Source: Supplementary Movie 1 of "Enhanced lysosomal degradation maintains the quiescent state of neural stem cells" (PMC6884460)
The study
The authors compare proliferating and quiescent neural stem cells (NSCs) in culture and in mouse brain, and alter lysosomal function with drugs, by deleting the gene for TFEB (a transcription factor that is a master regulator of lysosome production), or by expressing TFEB variants.

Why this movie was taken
It is the wild-type TFEB half of a pair; the other movie shows cells expressing a constitutively active mutant, TFEB S210A. Cultured mouse NSCs carry a lentiviral, doxycycline-inducible TFEB-GFP. Grey is bright field; green is TFEB-GFP, so only cells with detectable fusion protein appear green. Imaging began 1 day after seeding in doxycycline medium: one image every 10 min for 24 h (144 frames), played at 10 frames per second. The single merged view has darker seams and looks like a 2 x 2 tiled field (not stated). Red arrows, drawn on throughout, mark positions of dividing cells; red numbers are the frame numbers. No scale bar or clock is given.

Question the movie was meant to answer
How do NSCs expressing wild-type TFEB-GFP behave over a day, and how often do they divide?

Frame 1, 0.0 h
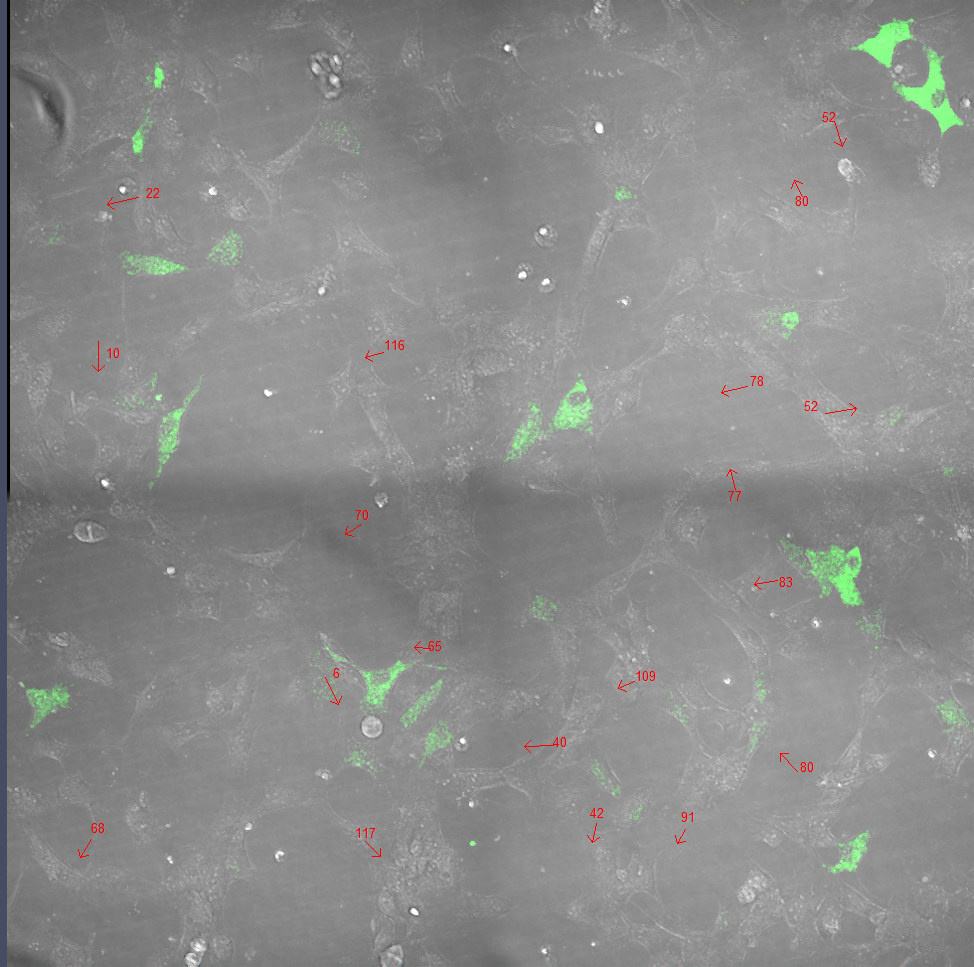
These are adherent mouse neural stem cells, dividing progenitors whose growth depends partly on how they run their lysosomes. TFEB switches on lysosomal and autophagy genes, but only from inside the nucleus. In other cell types, well-fed cells keep it out: mTORC1 at the lysosome surface phosphorylates TFEB, including the serine matching mouse S210, and 14-3-3 proteins then hold it in the cytoplasm. Losing that serine frees TFEB to enter the nucleus, so this wild-type movie asks how cells behave and divide when the extra TFEB can still be restrained.

After a day in doxycycline, only a minority of cells carry detectable TFEB-GFP, at very uneven levels, probably reflecting differences in lentiviral insertion and induction. In several of the brightest cells the fusion protein fills the cell body but leaves a dark oval nucleus, as expected if the restraint is working; dim, speckled cells are harder to judge. Most cells are spread flat with tapering processes, the interphase state. A rounded cell beside the arrow marked 6 has probably entered mitosis, and an oval cell at the left, with a line across its middle, may be at metaphase or just splitting. Neither shows detectable TFEB-GFP, so they report on the culture's proliferation rather than on TFEB's effect.

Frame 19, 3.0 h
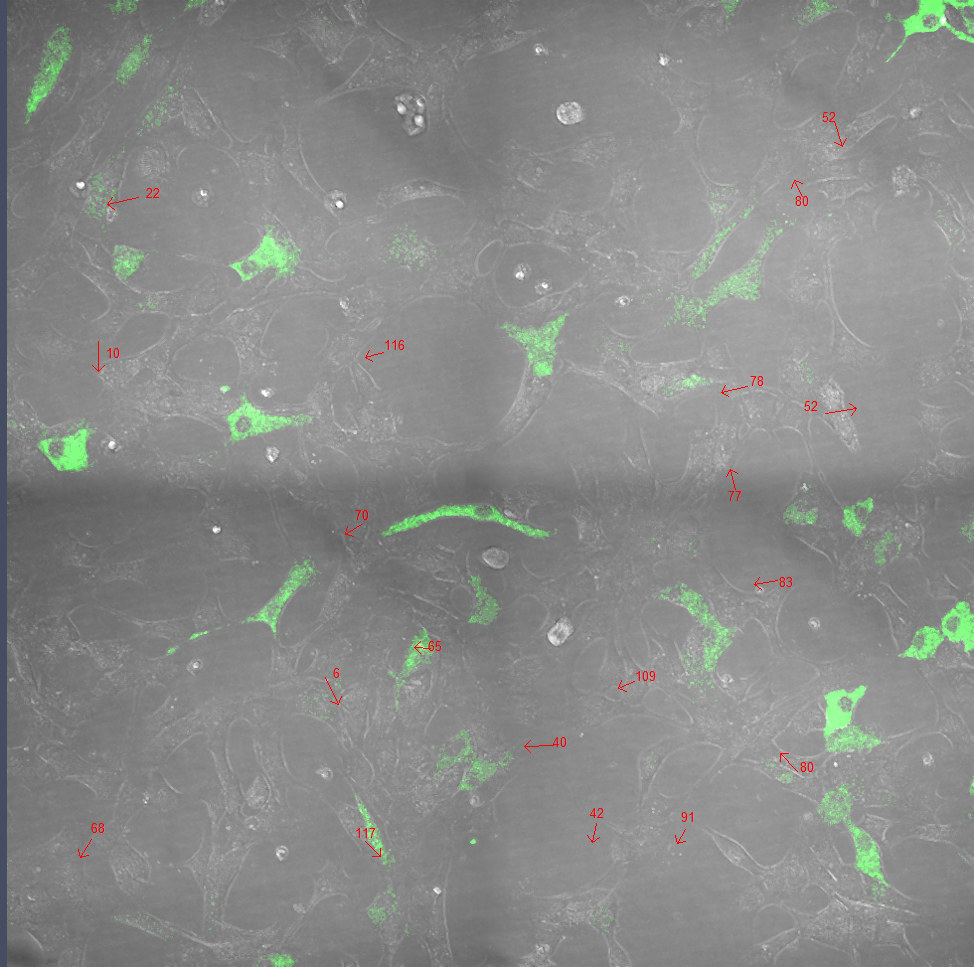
Stem cells carrying TFEB-GFP divide within the first three hours, so extra wild-type TFEB does not hold them out of mitosis. At arrow 6, a clearly expressing cell draws in, is an oval, signal-filled body at 0.7 h, two round expressing daughters at 0.8 h, and is re-spreading ten minutes later. At arrow 10, a fainter cell rounds at 1.3 h, is a pair at 1.5 h and has flattened by 1.7 h. Each arrow's number is the frame in which its two daughters first stand side by side. The rounded cell without detectable TFEB-GFP seen beside arrow 6 at the start was a different cell, already splitting by 0.2 h.

Otherwise expressers crawl vigorously, switching within half an hour between compact, triangular and spindle forms; one near the centre of the culture has stretched into a long bipolar strap. That speed fits actin-driven protrusion and rear retraction. Below arrow 83, a cluster of very bright cells pulls apart: one crawls away, draws out a thin strand and loses the connection. No rounding preceded this, so it is migration rather than division. Nuclei stay dark in these bright interphase cells, suggesting that TFEB's cytoplasmic restraint persists despite abundant protein. Cells without detectable TFEB-GFP also keep rounding.

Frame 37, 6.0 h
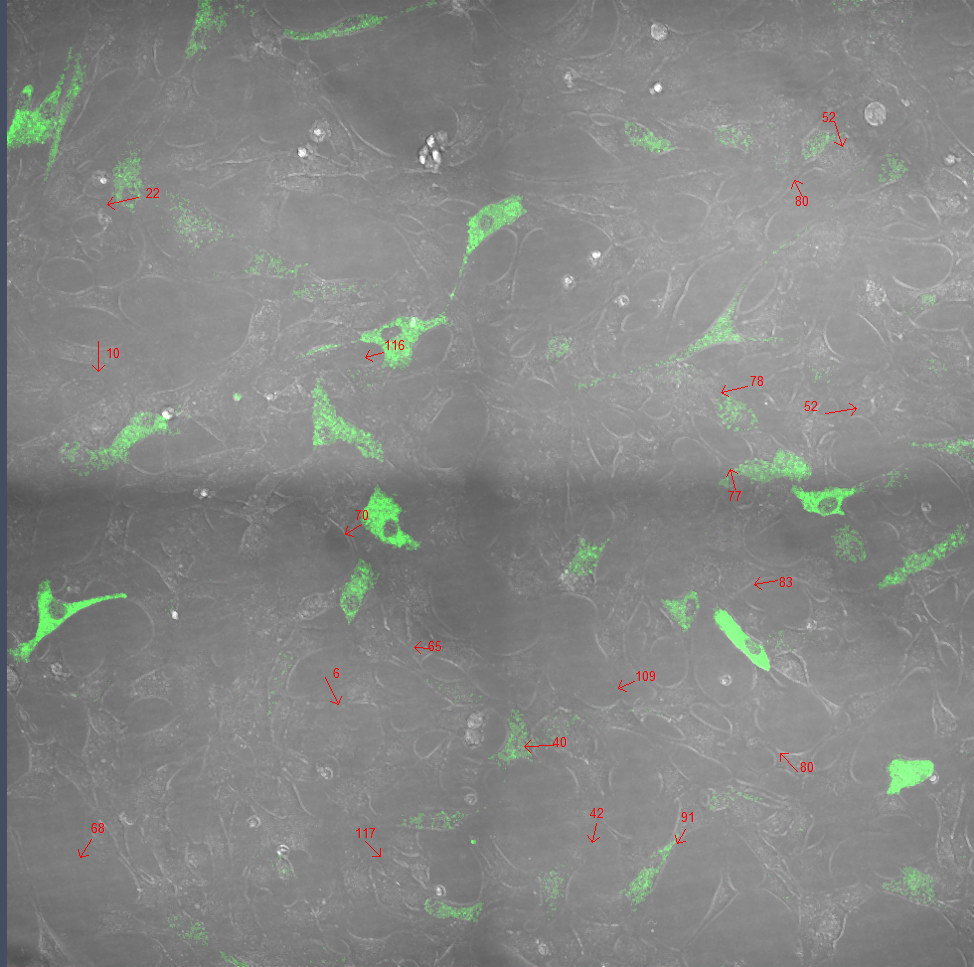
The culture keeps cycling while its strongest TFEB-GFP expressers crawl rather than divide. Beside arrow 22, a faintly expressing cell rounds at 3.4 h with speckled TFEB-GFP across it, is two round expressing daughters at 3.5 h, and has flattened ten minutes later, so cleavage and the start of re-spreading take only about twenty minutes. A cell without detectable fusion protein follows near arrow 116: at 4.0 h it is two small rounded bodies side by side, probably new daughters, which have lost that form half an hour later.

Two bright cells near arrow 116 converge, touch around 5.0 h and separate, one trailing a thin tail. They were distinct beforehand, so this is an encounter, not a division. The long strap pulled in within half an hour, probably by actomyosin contraction, and its cell moved toward arrow 70. Nuclei remain dark in resolvable bright cells, so the shape changes have not disturbed TFEB's cytoplasmic restraint.

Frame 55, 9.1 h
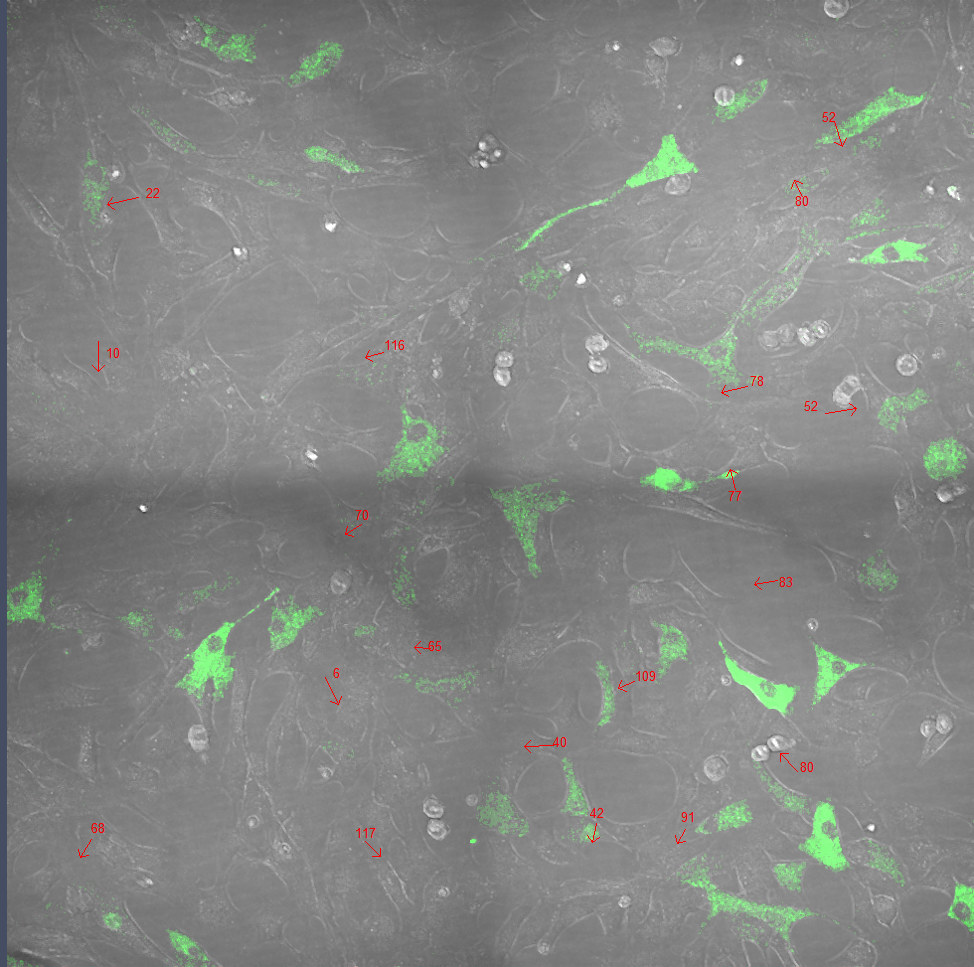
The culture now produces a burst of mitoses, and four of the dividing cells carry TFEB-GFP. The cell at arrow 40 draws in and is two small expressing daughters by 6.5 h, spread again at 6.7 h; the one at arrow 42 rounds at 6.7 h and is a pair at 6.9 h. At 8.4 h two more round together, a faint cell at the upper arrow 52 and a brighter, previously elongated one at the lower arrow 52, and both are pairs at 8.6 h. All re-spread within about ten minutes, so extra wild-type TFEB at these levels does not block mitosis or cytokinesis.

At the right edge, an expressing cell has pulled its ends in to become a broad, flat disc. It lacks the small, refractile outline of the dividing cells, so it is probably an interphase cell changing shape. By 9.1 h roughly twenty cells, mostly without detectable TFEB-GFP, are rounded or paired, some with a bar suggesting metaphase chromosomes; seeding may have partly synchronised them. The brightest cells keep crawling, with dark nuclei wherever these resolve.

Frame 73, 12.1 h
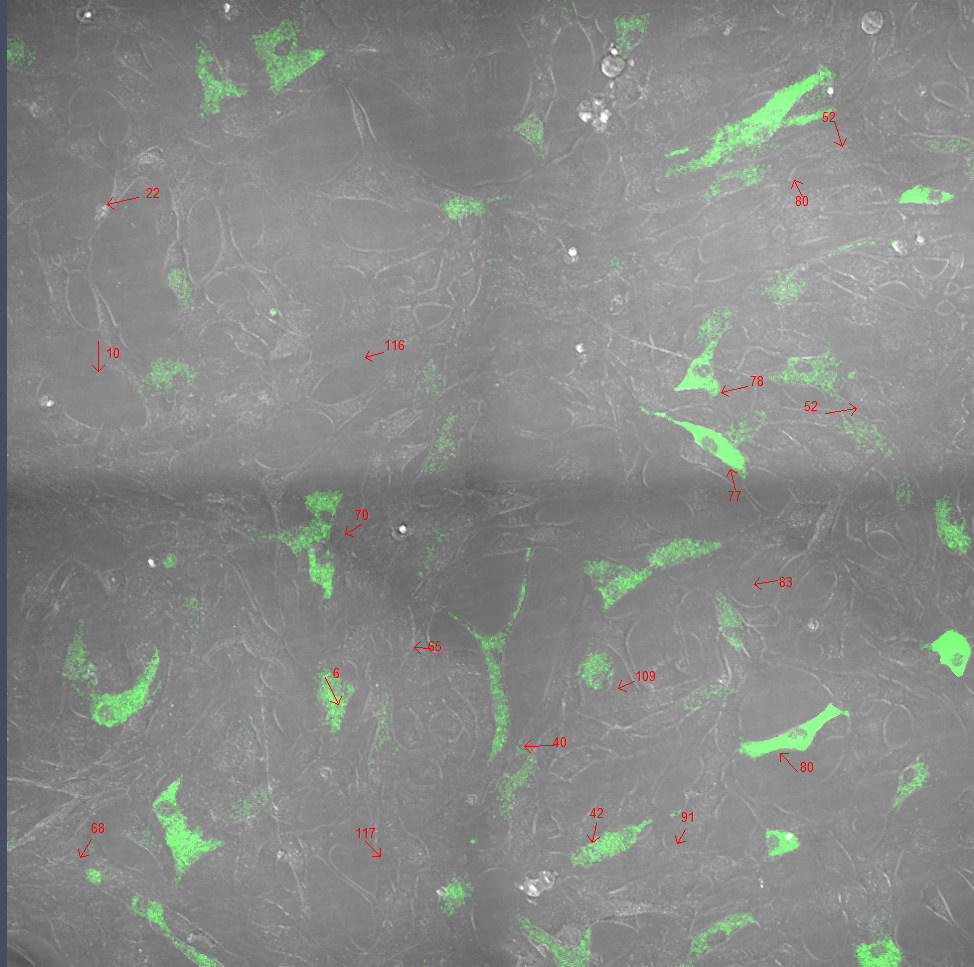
The mitotic burst subsides over these three hours: roughly twenty rounded or paired cells at 9.1 h fall to about half that through 10-11 h and to about six by 12.1 h, while individual daughters flatten in ten to twenty minutes. Three cells carrying TFEB-GFP divide as it fades. At arrow 65, a faint cell rounds at 10.6 h and is two daughters at 10.7 h. At arrow 68, another rounds at 11.1 h and is a tight pair at 11.2 h. At arrow 70, a more strongly expressing elongated cell loses its dark nucleus as it draws in, is a round, signal-filled disc at 11.4 h, and is two expressing daughters joined by a thin bridge at 11.6 h, separated and spreading by 12.1 h. The disc at the right edge simply re-elongates without rounding or a pair, so it was not dividing.

The brightest cells still migrate. Above arrow 80, two meet at 9.2 h, overlap with two separate dark nuclei for about an hour and have parted by 10.6 h, an encounter rather than a division; near the upper arrow 52, another retracts its long tail and aligns with a neighbour. Restraint of TFEB therefore persists in the interphase cells of a proliferating culture.

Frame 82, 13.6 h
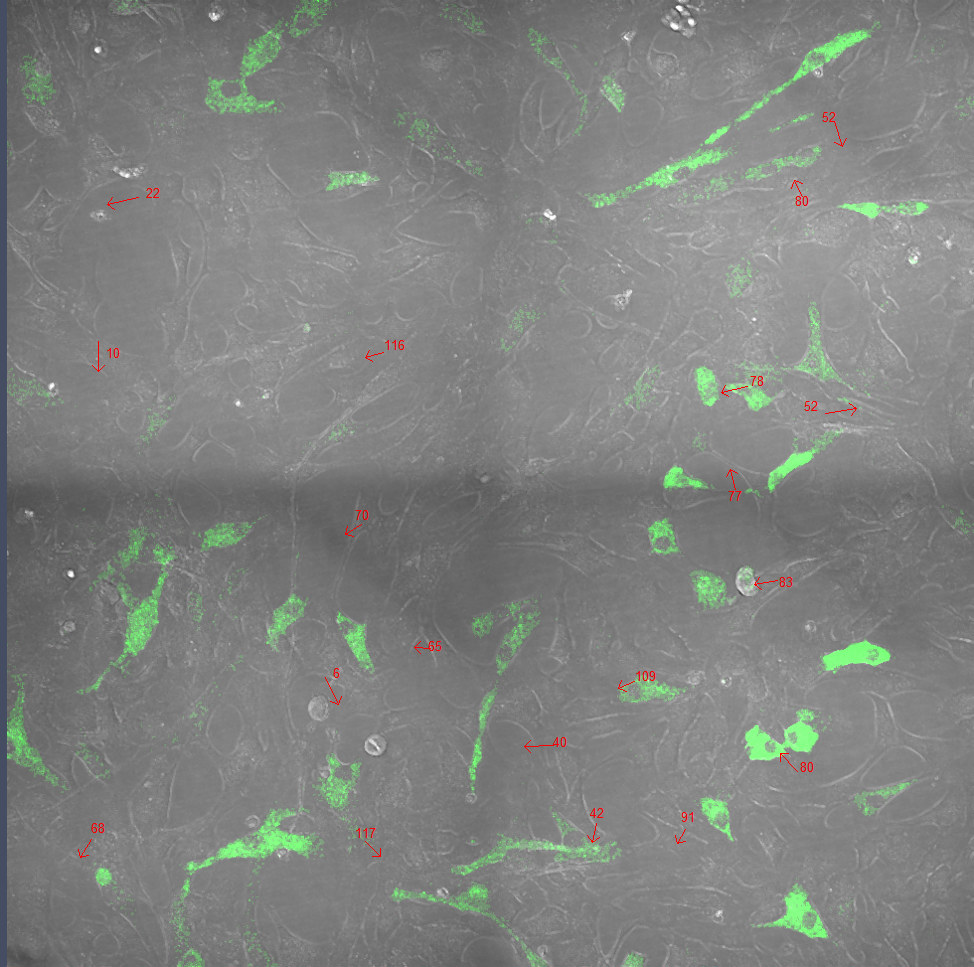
The brightest TFEB-GFP expressers now divide too, so even high levels of the wild-type protein permit mitosis. At arrow 77, a long cell loses its dark nucleus by 12.4 h while still tapering, shows a pale bar across its middle at 12.6 h and is two daughters at 12.8 h. The cell at arrow 78 is round at 12.8 h and a pair ten minutes later. At the lower arrow 80, a cell rounds at 13.1 h, leaving thin strands that are probably retraction fibres, and is a pair at 13.3 h; a fainter cell at the upper arrow 80 divides in the same frame.

These divisions also test TFEB's restraint. The dark nucleus disappears before cells fully round, as expected when the envelope breaks down and TFEB-GFP mixes with the chromatin space. It is back one frame after the pair appears, at 12.9 h in both arrow 77 daughters and 13.4 h in both at the lower arrow 80, so reforming nuclei exclude most of the protein within about ten minutes. In other cells TFEB stays phosphorylated through mitosis although mTORC1 is then inactive, probably through CDK1 (PMC7138195), so restraint may never have lapsed.

A faintly expressing cell at arrow 83 has just rounded, while a non-expressing cell near arrow 6 shows a bar resembling a metaphase plate.

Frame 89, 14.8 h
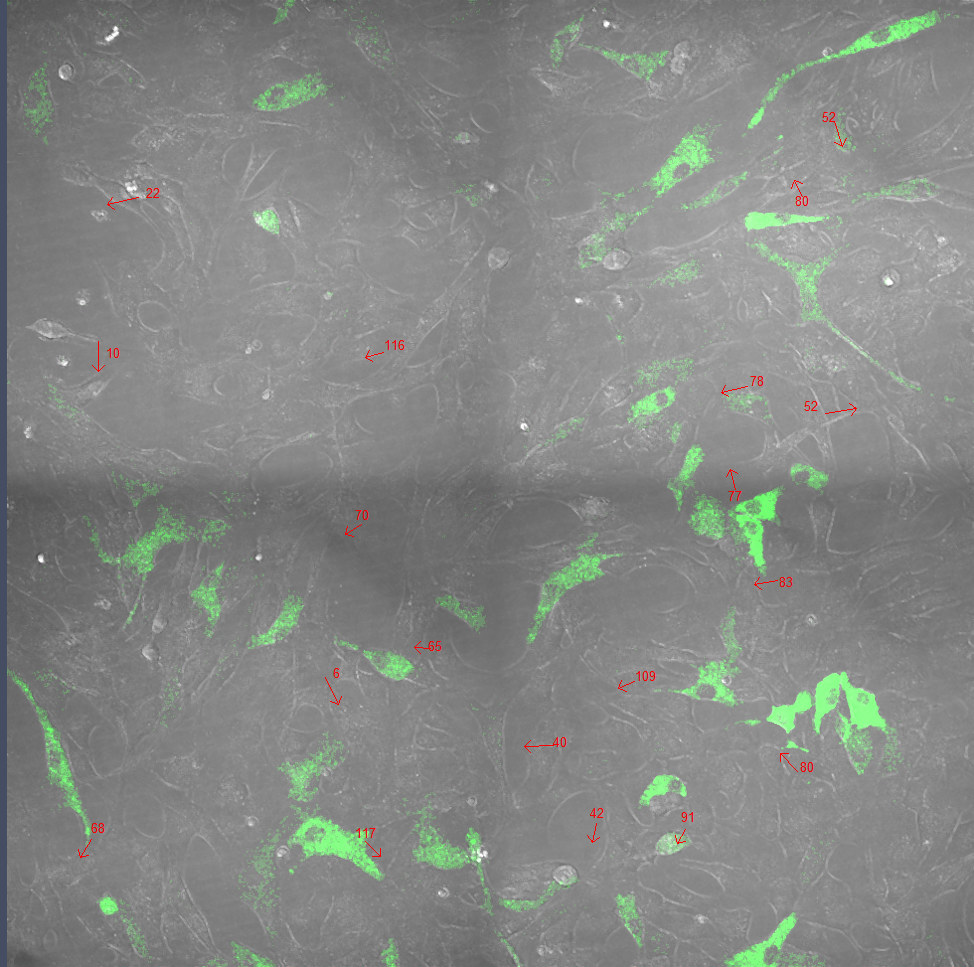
Cytokinesis is followed quickly by a return to crawling, so division only briefly interrupts motility. The rounded, faintly expressing cell at arrow 83 shrinks by 13.8 h as signal spreads beside it; by 14.1 h it is replaced by a flat, speckled cell. A division fits, although a neighbour hides the second daughter. A non-expressing cell nearby goes from a rounded form at 14.1 h to a pair at 14.4 h and loses that form by 14.6 h, so exit and re-spreading take minutes.

The arrow 78 daughters drift apart, while those at 77 appear to crawl back into contact. A bright neighbour moves into one arrow 80 daughter, making a cluster of three by encounter, not division. Resolvable nuclei in these bright cells stay dark, so TFEB's cytoplasmic restraint outlasts the re-entry into interphase.

At arrow 91, a faintly expressing cell has become compact and oval, probably entering mitosis.

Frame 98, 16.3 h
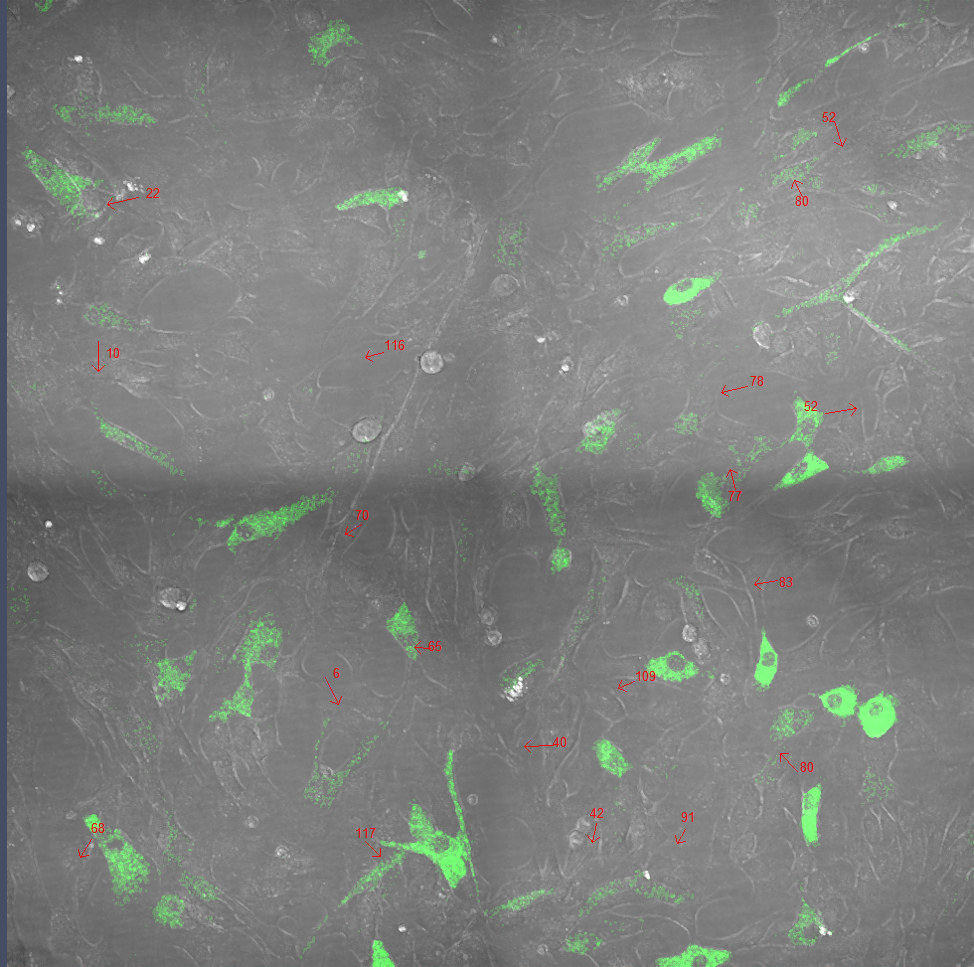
One faintly expressing cell divides early in this interval, then mitosis shows mainly in TFEB-GFP-negative cells while the brightest expressers disperse. At arrow 91, the compact cell is a round, refractile disc at 14.9 h, a constricted two-lobed body carrying TFEB-GFP at 15.1 h and flat expressing material at 15.3 h, so its cleavage again takes about ten minutes; its daughters then merge visually with a neighbour. Beside the expressing cell near arrow 109, a single non-expressing round cell at 16.1 h has become two small round cells by 16.3 h. Two more have newly rounded near arrow 116, probably for mitosis.

The two cells taken as arrow 77's daughters part again by 15.1 h and crawl in opposite directions, one past arrow 83. The arrow 80 cluster also breaks up, one member travelling well away by 16.3 h, so their contacts are evidently transient. The two left behind become compact but keep distinct, darker nuclei. Those intact nuclei argue against mitosis so far and show TFEB still largely cytoplasmic, hours after the divisions.

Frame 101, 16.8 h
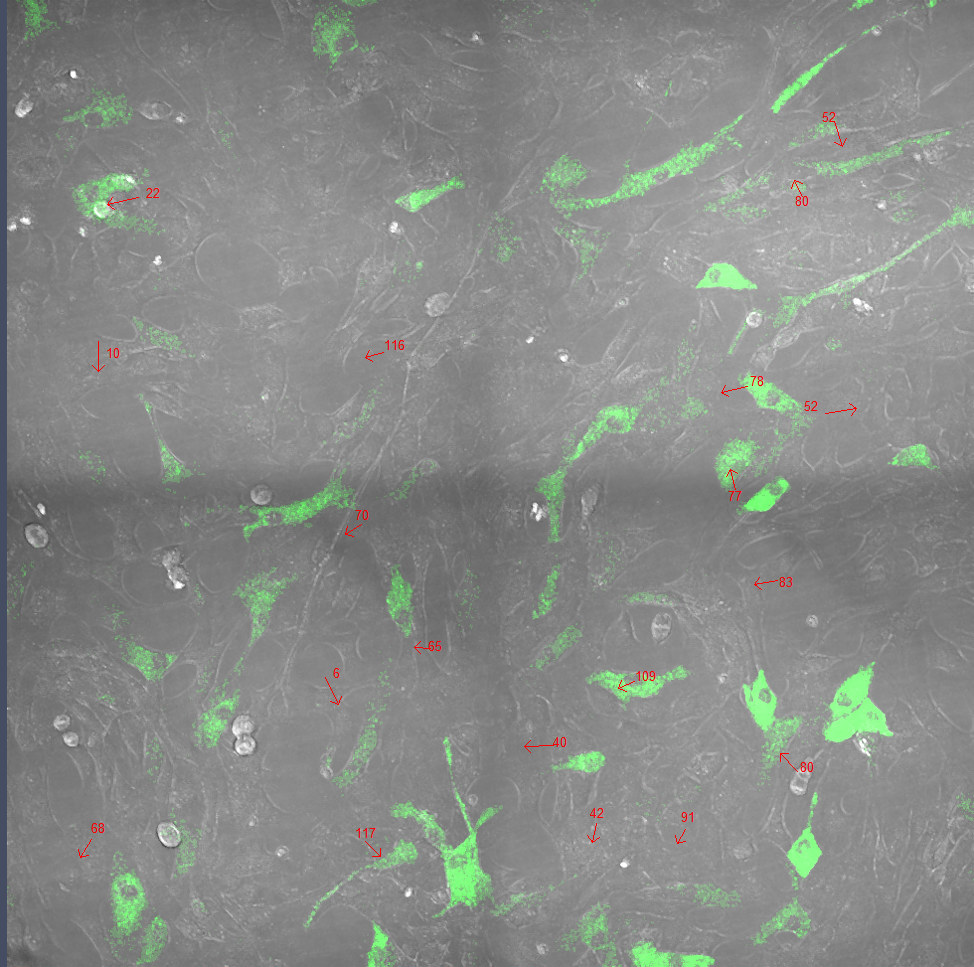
TFEB-GFP-negative cells produce another small cluster of mitoses, while the brightest expressers change shape without visibly dividing. Near arrow 116, one rounded cell becomes a pair by 16.4 h, and by 16.8 h neither of the two rounded cells there keeps that form. A single cell left of arrow 6 at 16.6 h is a tight pair ten minutes later. The pair near arrow 109 flattens by 16.4 h; above that arrow, another cell rounds and shows a bar by 16.8 h, probably aligned or just-separating chromosomes. A cell below the lower arrow 80 has a similar bar. Expressers are a minority, so this short lull does not imply that TFEB slows their cycle.

The two compact cells left from the arrow 80 cluster touch by 16.4 h, then spread into angular, overlapping forms with dark nuclei still resolvable. They were therefore probably changing shape rather than entering mitosis. Their former partner grows a thin process and broadens behind it, while the arrow 109 cell stretches lengthwise, showing active motility with TFEB still mainly cytoplasmic.

